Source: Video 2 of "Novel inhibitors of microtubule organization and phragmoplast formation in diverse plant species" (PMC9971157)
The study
The authors test small molecules from commercial libraries on Arabidopsis thaliana zygotes, inside ovules cultured in vitro, to look for effects on plant cell division. They follow up chosen compounds in zygotes and other plant cells by live imaging.

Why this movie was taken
It compares microtubules in living zygotes under four treatments, one labelled panel each, left to right: DMSO (solvent control), oryzalin (a known microtubule inhibitor, 1 µM), PD-180970 and PP2 (10 µM each; in animals they inhibit the tyrosine kinases Bcr-Abl and Src, respectively). Green is Clover fused to the tubulin TUA6, expressed from the EC1 promoter (EC1p::Clover-TUA6), and reports microtubules. There is no separate nuclear or membrane marker. Each frame is a maximum-intensity projection from two-photon microscopy. The printed clock (h:min from the first frame) runs from 00:00 to 05:50 over 36 frames, which fits about 10 min per frame, although the caption says 20 min. Scale bar 10 µm.

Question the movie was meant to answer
How are microtubules arranged in the zygote over time, and does this differ between the four treatments?

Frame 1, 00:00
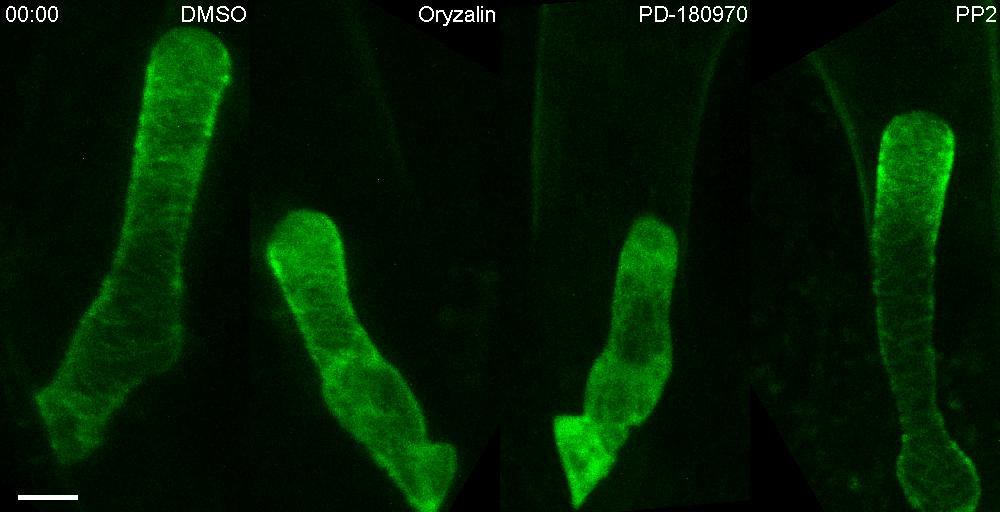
Each panel shows one fertilised egg cell, still inside its cultured ovule. The Arabidopsis zygote is anchored at the micropylar end and elongates from its opposite, apical tip. Other work shows that transverse cortical microtubules in the zygote help keep it narrow as it grows, while the nucleus moves apically and large vacuoles fill the base. Microtubules then build the preprophase band, spindle and phragmoplast for an asymmetric division into a small apical and a long basal cell. The experiment asks whether two animal kinase inhibitors disturb this polymer, as oryzalin does by binding tubulin and blocking assembly.

All four zygotes are already elongated, and none shows a spindle or phragmoplast, so they are probably in interphase. The DMSO zygote has fine filaments running across its long axis, and the PP2 zygote has a similar array, with the strongest signal near its tip. The oryzalin zygote keeps some transverse striations over a hazier cytoplasm, suggesting partial loss of polymer. The PD-180970 zygote has almost no resolvable filaments: Clover-TUA6 is diffuse, as expected of unpolymerised tubulin, and outlines dark compartments, probably vacuoles. The bright wedge at its base is probably a neighbouring synergid or its remnant. With one cell per treatment and an unstated exposure before 00:00, stage differences remain possible.

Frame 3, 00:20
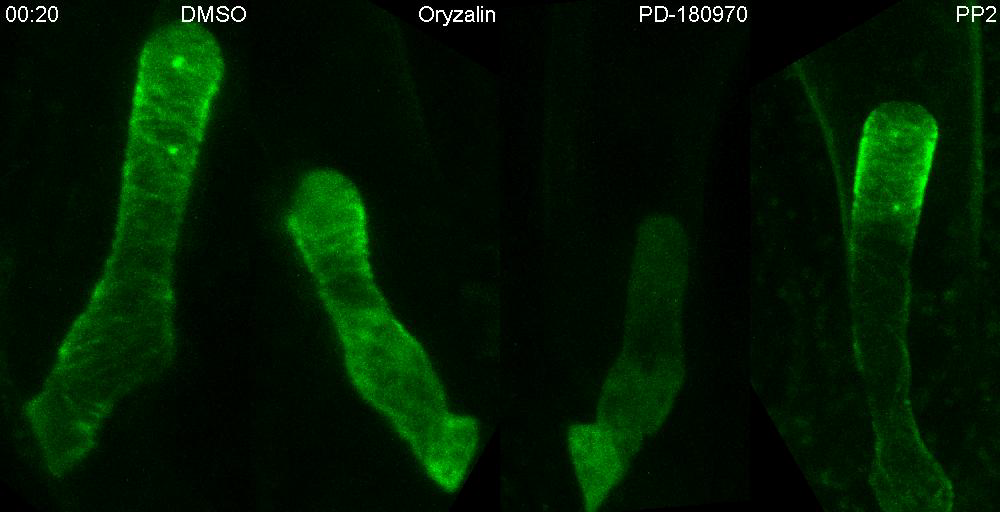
The DMSO and PP2 zygotes keep a polymerised cortical array and are rearranging it, still in interphase. In DMSO, transverse filaments persist in the apical half and oblique ones stand out more clearly toward the base. In PP2, microtubules have become concentrated in a subapical band with a fairly sharp lower edge. Elongating zygotes are known to carry a subapical transverse band, so this zygote probably still has normal growth polarity. Both cells also show two compact Clover-TUA6 foci, about 12 to 15 µm apart. With no spindle fibres between them and the cortical array intact, I would not call them spindle poles; they could be local microtubule clusters or tubulin aggregates.

The oryzalin zygote retains some apical striations, but its base is now mostly haze, consistent with partial depolymerisation. The PD-180970 zygote still lacks filaments. Its dip in signal and partial recovery are shared by the neighbouring wedge, so they probably reflect focus or detection rather than tubulin loss. Net growth is hard to separate from drift.

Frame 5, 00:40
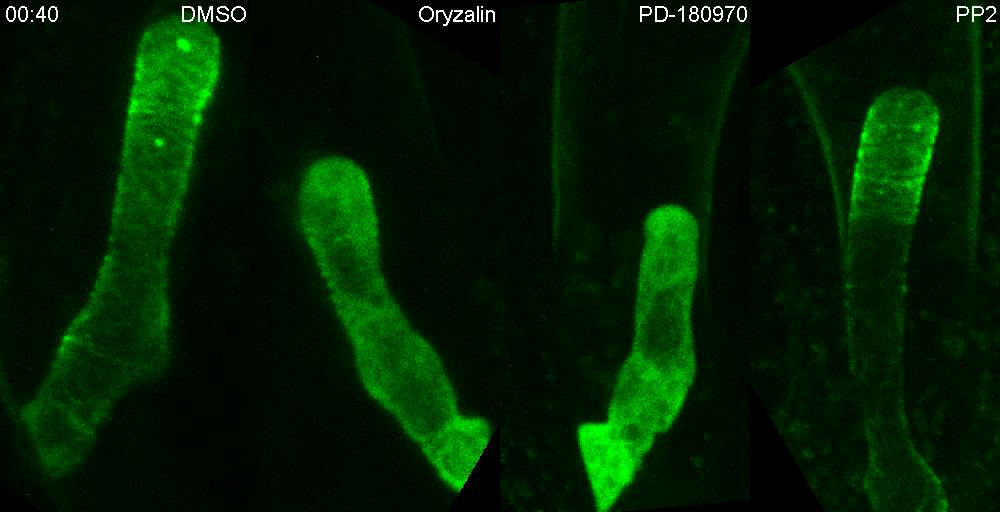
The oryzalin zygote has now lost most of its remaining cortical microtubules. Its apical striations fade step by step over these 20 minutes, leaving nearly uniform Clover-TUA6 around dark, probably vacuolar areas. Because the signal stays strong while the pattern goes, the tubulin is probably still present but unpolymerised: with oryzalin holding free dimers, microtubules that shrink are not replaced.

The PD-180970 zygote brightens again along with its neighbouring wedge and the surrounding ovule, confirming that its earlier dimness was detection, not tubulin loss. No filaments return. Diffuse tubulin instead reveals a large mid-cell vacuole that changes outline, with a cytoplasmic strand across its apical side, so the cytoplasm is still active.

The DMSO and PP2 zygotes keep dense transverse arrays below the tip, and PP2's band retains its sharp basal limit. DMSO's two foci persist and shift, whereas PP2's change in number and position, which further argues against spindle poles. No division array has formed.

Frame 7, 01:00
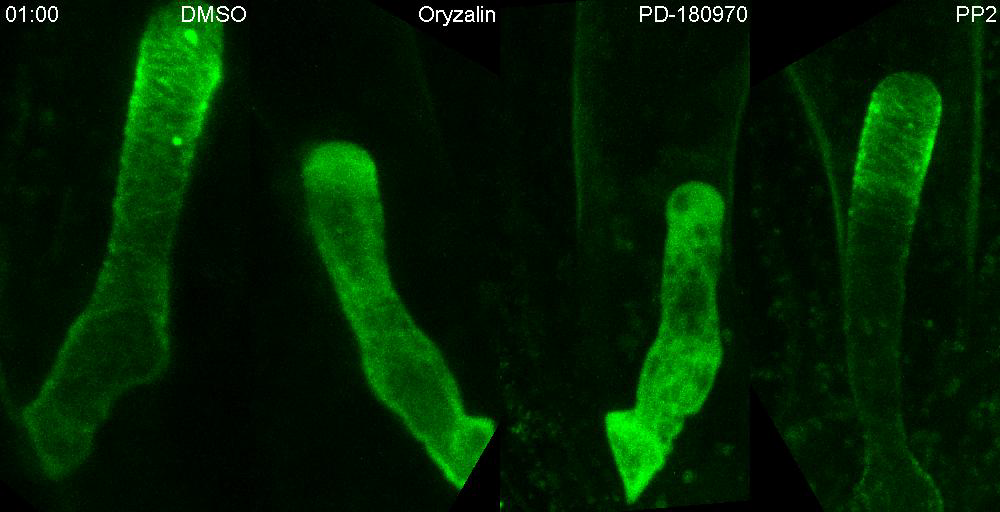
The zygotes are elongating, and the untreated-like arrays move with the growing tip. In DMSO, oryzalin and PP2, the tip advances roughly 2 µm while the base stays put, so growth now stands out from drift. In PP2, the basal limit of the transverse band shifts apically by about as much as the tip, implying microtubules are lost behind and added ahead. DMSO keeps its dense apical array, with a large, probably vacuolar compartment clearer in its basal bulge.

The oryzalin zygote still elongates with few resolvable microtubules, so turgor and existing wall organisation may suffice for now. Its diffuse tubulin gathers into a bright apical cap above paler, probably more vacuolated cytoplasm.

The PD-180970 zygote shows more round, tubulin-excluding compartments, including one at the tip. They are probably vacuoles being remodelled or carried apically, though the tip one could be the nucleus, and a focus shift may have exposed some. Part of this cell's displacement is drift shared with its wedge. No division array has appeared.

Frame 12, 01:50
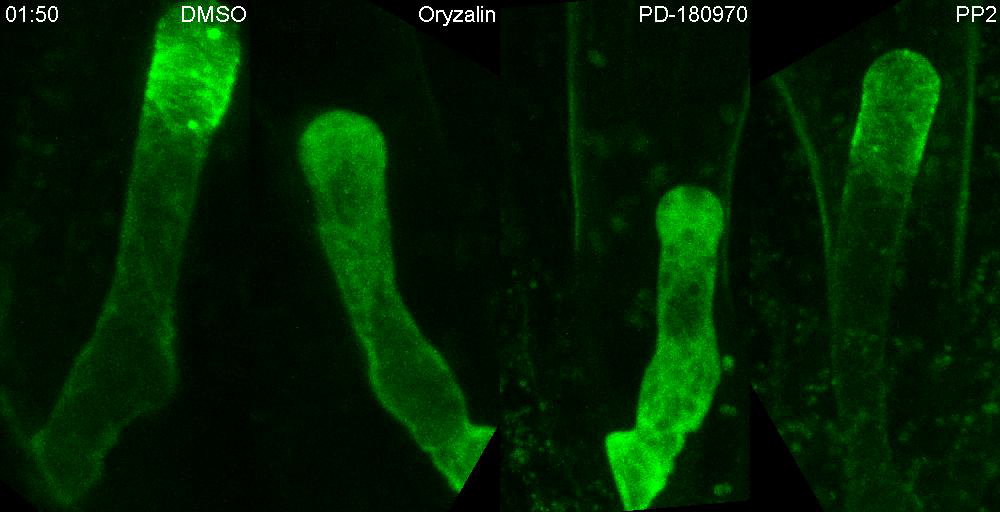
The DMSO zygote is gathering its microtubules into a compact band below the tip, while the shank behind loses most of its transverse filaments. The band's basal limit is already sharp by 01:10 and then moves apically. The lower Clover-TUA6 focus travels with this edge and closes slightly on the upper one, unlike spindle poles separating. Microtubule turnover probably favours the growing apex. The band could foreshadow the preprophase band, but it is still broad.

PP2 also keeps a subapical array while its tip advances about 4 µm, though by 01:50 its filaments are less distinct, partly perhaps from a focus shift that dims the base.

The oryzalin zygote elongates by about 6 µm with diffuse tubulin and a now well-defined basal compartment, probably a vacuole. PD-180970 forms a rounded apex above a narrower neck and lengthens less, by about 3 µm. Both filament-poor apices widen by 15 to 20%, whereas the two apices with a transverse band widen by only 2 to 3%. This fits the idea that transverse microtubules restrain sideways growth of the tip, although four cells cannot prove it. PD-180970's apical compartment disappeared by 01:10, making a nucleus settled there less likely.

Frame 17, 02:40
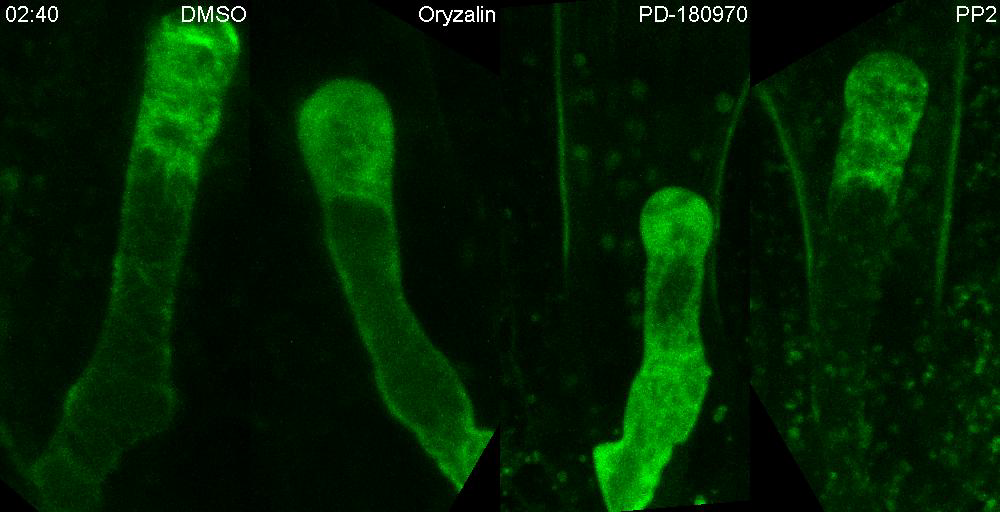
The DMSO and PP2 zygotes enter mitosis, while the two filament-poor cells do not build a division array. In DMSO, the cortical array disappears by 02:20 as tubulin concentrates into an axial spindle near the tip. By 02:30 a transverse phragmoplast nearly spans the cell, and by 02:40 it has gone and filaments have returned. Dark compartments on either side of its former position are probably daughter nuclei, consistent with a small apical and a long basal cell.

PP2 still has its cortical band at 02:20 and a two-lobed axial array at 02:30, probably an anaphase spindle or early phragmoplast. By 02:40 interphase-like filaments are back, but no transverse phragmoplast or partition has been seen, so cytokinesis is not shown. In another movie of this study, with nuclear and membrane markers, a PP2-treated zygote separated its chromatin, then its two nuclei came back into contact with no visible membrane between them. That cell took about 30 minutes from interphase nucleus to separated chromatin; the single interval here fits the caption's 20-minute spacing better than the clock. No narrow preprophase band was caught.

The oryzalin zygote gathers cytoplasm into a swelling apex above a large, probably vacuolar compartment. Their sharp boundary is probably not a cell plate, since no phragmoplast preceded it. PD-180970's apex also swells, with diffuse tubulin. Lost transverse microtubules could contribute to both.

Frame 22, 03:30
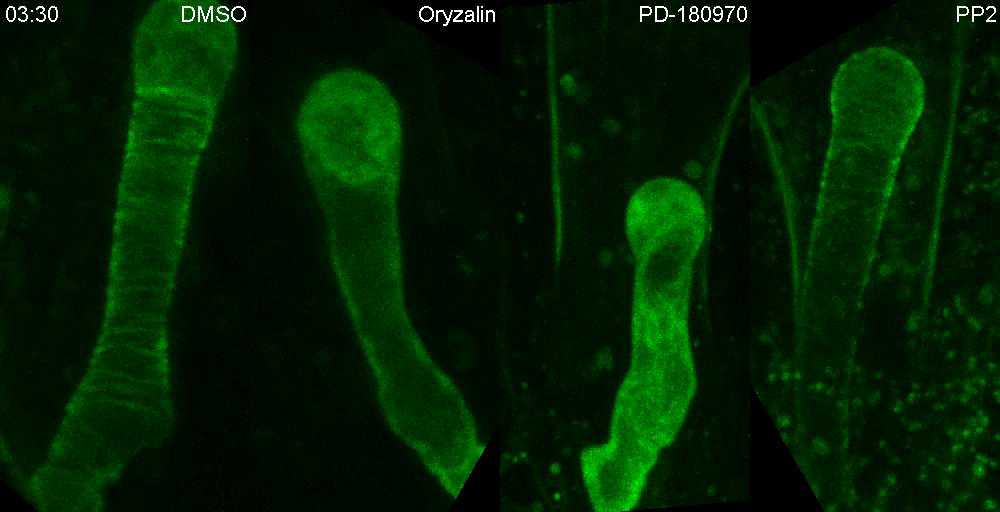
After division, the DMSO embryo rebuilds interphase cortical arrays separately in each daughter cell. In its basal cell, oblique filaments appear along the shank by 02:50, and mostly transverse hoops fill it down to the basal bulge by 03:30. Microtubules are probably being nucleated along the whole cortex and then aligned. A straight tubulin line persists between the former dark compartments, supporting their reading as daughter nuclei; it probably marks microtubules lining the new cross wall.

PP2 restores a fainter array of fine hoops along its shank, but no cross wall appears. A curved line at 02:50 bounds a pale round compartment, probably a nucleus, and has faded by 03:00. PP2 has therefore returned to interphase without visible cytokinesis; it may now hold two nuclei in one cytoplasm.

The oryzalin and PD-180970 cells remain undivided and filament-poor. In oryzalin, the boundary below the apical cytoplasm tilts and rounds, so it is a mobile cytoplasm–vacuole interface rather than a wall. A paler compartment within that cytoplasm, visible from 02:50, is probably the nucleus. PD-180970's vacuole also keeps changing shape below its apex.

All four apices widen by roughly a tenth. In DMSO and PP2 this is their first clear widening, and it follows the loss of the dense subapical band at mitosis, so the band may have been holding the tip narrow.

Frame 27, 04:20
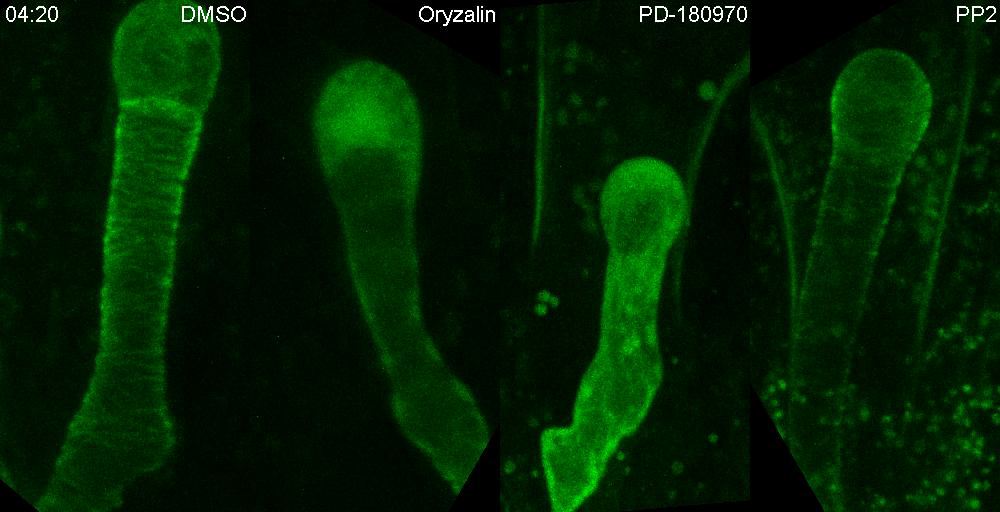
The oryzalin cell probably enters mitosis without microtubules. From 03:50 to 04:10 cytoplasm rings a paler apical compartment about 9 µm across, probably its nucleus. By 04:20 that compartment has gone and Clover-TUA6 is brightest where it had been, as expected if the nuclear envelope broke down and free tubulin entered, although a focal shift could contribute. No spindle fibres form. In oryzalin-treated tobacco cells from this study, tubulin likewise fills the site of the former nucleus, and oryzalin-treated Arabidopsis zygotes are known to condense their chromatin but fail to divide it [PMC10095797].

In the DMSO basal cell, transverse hoops become denser along the shank below the cross wall, so its cortical array probably continues to be filled in and aligned after division. The tubulin line at the cross wall persists, with a slight constriction beside it, supporting its reading as a wall. PP2's apex widens by nearly a tenth while its tip barely advances. Its brighter apical cytoplasm gives way to a paler neck crossed by fine hoops, but no fixed line separates them, so this could be the edge of a basal vacuole.

In PD-180970, a dark compartment shifts from the neck into the swollen apex; it could be vacuole or nucleus. Bright tubulin clusters change position in the shank without forming filaments, perhaps aggregates or cytoplasmic pockets between vacuoles. Most of this cell's displacement is shared with its basal wedge, so it elongates little.

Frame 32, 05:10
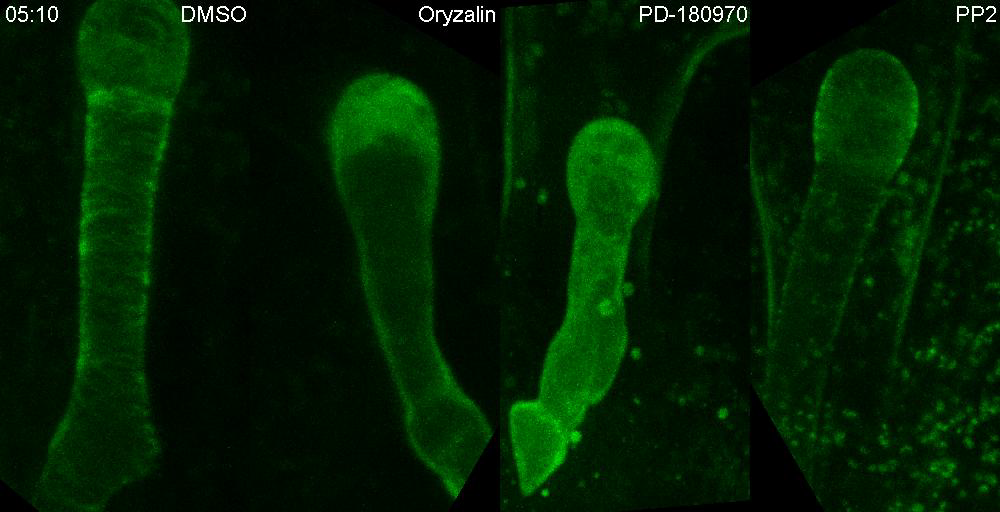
The DMSO embryo stays in two-celled interphase, and neither daughter builds a second division array. Its cross-wall tubulin line remains, though fainter, while the basal cell's regular hoops become less even and more curved, so its cortical array is probably still turning over. PP2 also stays in interphase. Its basal hoops become hard to resolve, and its apical cytoplasm outshines the neck across a clearer limit. No cross-wall line lies there, so this limit is as likely to be a cytoplasm–vacuole interface as a daughter boundary.

The oryzalin cell keeps its tubulin massed in the apical cap, with neither spindle fibres nor a pale nucleus, as expected of a cell held in mitosis. In another movie of this study, an oryzalin-treated zygote kept its chromatin compact for about 100 minutes. Meanwhile the vacuole expands apically: its front becomes a dome, and the cap above it thins by about a quarter. The cell has stopped elongating since about 04:00. Vacuole enlargement, or cytoplasm draining along the sides, would explain the thinner cap.

In PD-180970, a dark compartment moves from mid-apex back toward the neck, and the patchy shank becomes more uniform, so organelles remain mobile. The round bright body at its edge resembles bodies in the surrounding ovule, so some clusters I called tubulin aggregates may simply overlie the cell. It still elongates only slightly.

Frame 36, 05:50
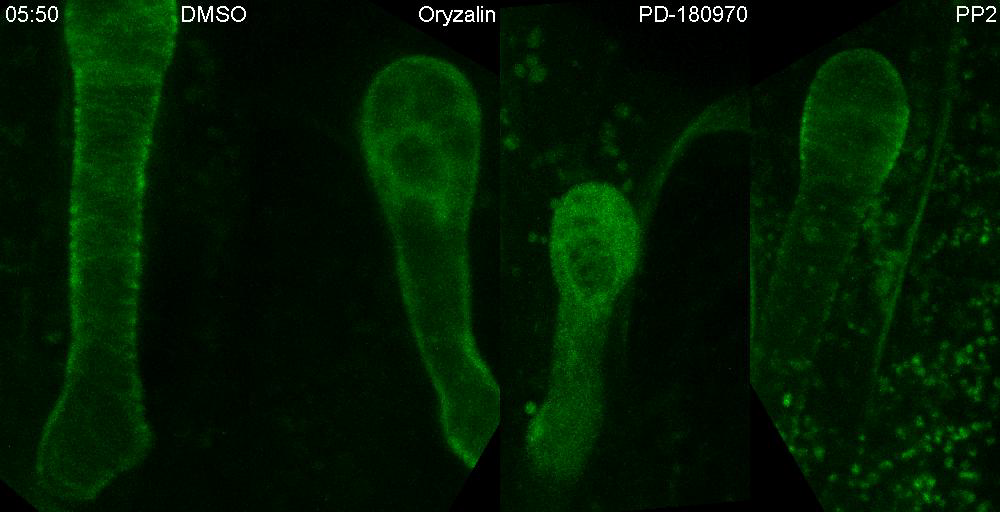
The oryzalin zygote probably leaves mitosis without dividing. The central tubulin mass has evened out by 05:20. At 05:30 the cap gives way to a paler tip above a cytoplasmic band that encloses a single round compartment, 6 to 8 µm across, probably a nucleus that has re-formed; it stays ringed by cytoplasm through 05:50. No spindle, phragmoplast or cross wall comes before it. By 05:50 strands separate several paler, probably vacuolar spaces around it. The compartment lies farther from the tip than the earlier one did, and in another movie of this study an oryzalin-treated zygote likewise re-formed one round nucleus that moved basally. Such mobility without resolvable microtubules suggests that actin and vacuole remodelling continue, though a focal shift may contribute.

In the PD-180970 cell, a large oval compartment with uneven contents appears in the apex from 05:40 and lies near the neck by 05:50; nucleus or vacuole remains unresolved. Its basal displacement is shared with surrounding ovule tissue, so it is drift, not shrinkage.

The DMSO basal cell alternates between oblique and transverse filaments and ends with mostly transverse hoops, consistent with ongoing cortical turnover. PP2 keeps a faint array and its apical limit blurs, still without a cross-wall line. Only the DMSO cell visibly completed division during the movie; PP2 built a division array but no visible wall.

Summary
The Arabidopsis zygote uses one polymer for two tasks: transverse cortical microtubules accompany its narrow, polarised growth, and a spindle and phragmoplast then divide it asymmetrically. The DMSO zygote starts with a transverse array, gathers it into a subapical band by 01:50, builds a spindle at 02:20 and a phragmoplast at 02:30, and has filaments again at 02:40. A lasting tubulin line at the cross wall and hoops in the basal cell follow, densest at 04:20. PP2 keeps a similar band from 00:20 and forms an axial division array at 02:30, but returns to interphase without a visible phragmoplast plate or cross wall.

The oryzalin zygote loses most of its striations by 00:40, and PD-180970 has almost no filaments from the start. Their Clover-TUA6 stays bright but diffuse, probably as unpolymerised tubulin, and neither builds a spindle by 05:50. The oryzalin cell still elongates by about 18 µm before stalling near 04:00, and PD-180970 by about 9 µm. In oryzalin, the probable nucleus disappears into a tubulin-rich mass at 04:20 and a single round one appears at 05:30, as expected of mitotic arrest and exit without division.

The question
The movie answers clearly for these four cells, and only partly for the treatments in general. DMSO shows transverse cortical microtubules (00:00, 00:40), a division array (02:20–02:30) and renewed hoops (04:20). PP2 leaves the cortical array and the axial division array in place, with fainter filaments afterwards, but its cell shows no cross wall. Oryzalin retains partial striations at 00:00 and diffuse tubulin by 00:40. PD-180970 resembles oryzalin, with diffuse tubulin at 00:00 and no division array in any frame.

One cell per treatment, unknown prior exposure, possible stage differences and focus changes limit generalisation. Without a membrane or nuclear marker, failed cytokinesis in PP2 is an inference, supported by another movie of this study in which a PP2-treated zygote's two nuclei came back together with no visible membrane between them. The movie cannot show whether PD-180970 acts on tubulin directly, and the 10- or 20-minute interval leaves rates uncertain; the speed of mitosis here favours 20.

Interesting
1. The two kinase inhibitors seem to stop division at different steps. PD-180970 coincides with loss of filaments, whereas PP2 spares them but leaves no cross wall after its division array. PP2 may therefore disturb phragmoplast formation: plants lacking two phragmoplast kinesin-12 proteins fail to organise a working phragmoplast in microspores [PMC6747500]. The contrast is clear in these cells; both mechanisms are guesses. Purified-tubulin assembly, washout and faster imaging of phragmoplast and cell-plate markers would test them.

2. Apical swelling follows loss of the transverse band. From 01:00 to 02:10 the two filament-poor apices widen by about a fifth and the other two by about a twentieth; DMSO and PP2 widen clearly only after the band goes at mitosis. By about 05:00 the filament-poor apices have widened by roughly half and the others by nearly a third. The band may restrain sideways growth, with some swelling being developmental or caused by culture. I am moderately sure of the difference. Wall and cellulose markers in more zygotes would help.

3. The oryzalin cell appears to enter and leave mitosis without a spindle (04:20–05:30). Oryzalin is known to prolong division and leave condensed, undivided nuclei in Arabidopsis zygotes [PMC10095797]. Confidence is moderate, given one cell, no nuclear marker and possible focus drift. Chromatin, nuclear-envelope and cyclin markers would test it, and latrunculin would show whether actin moves the new nucleus.

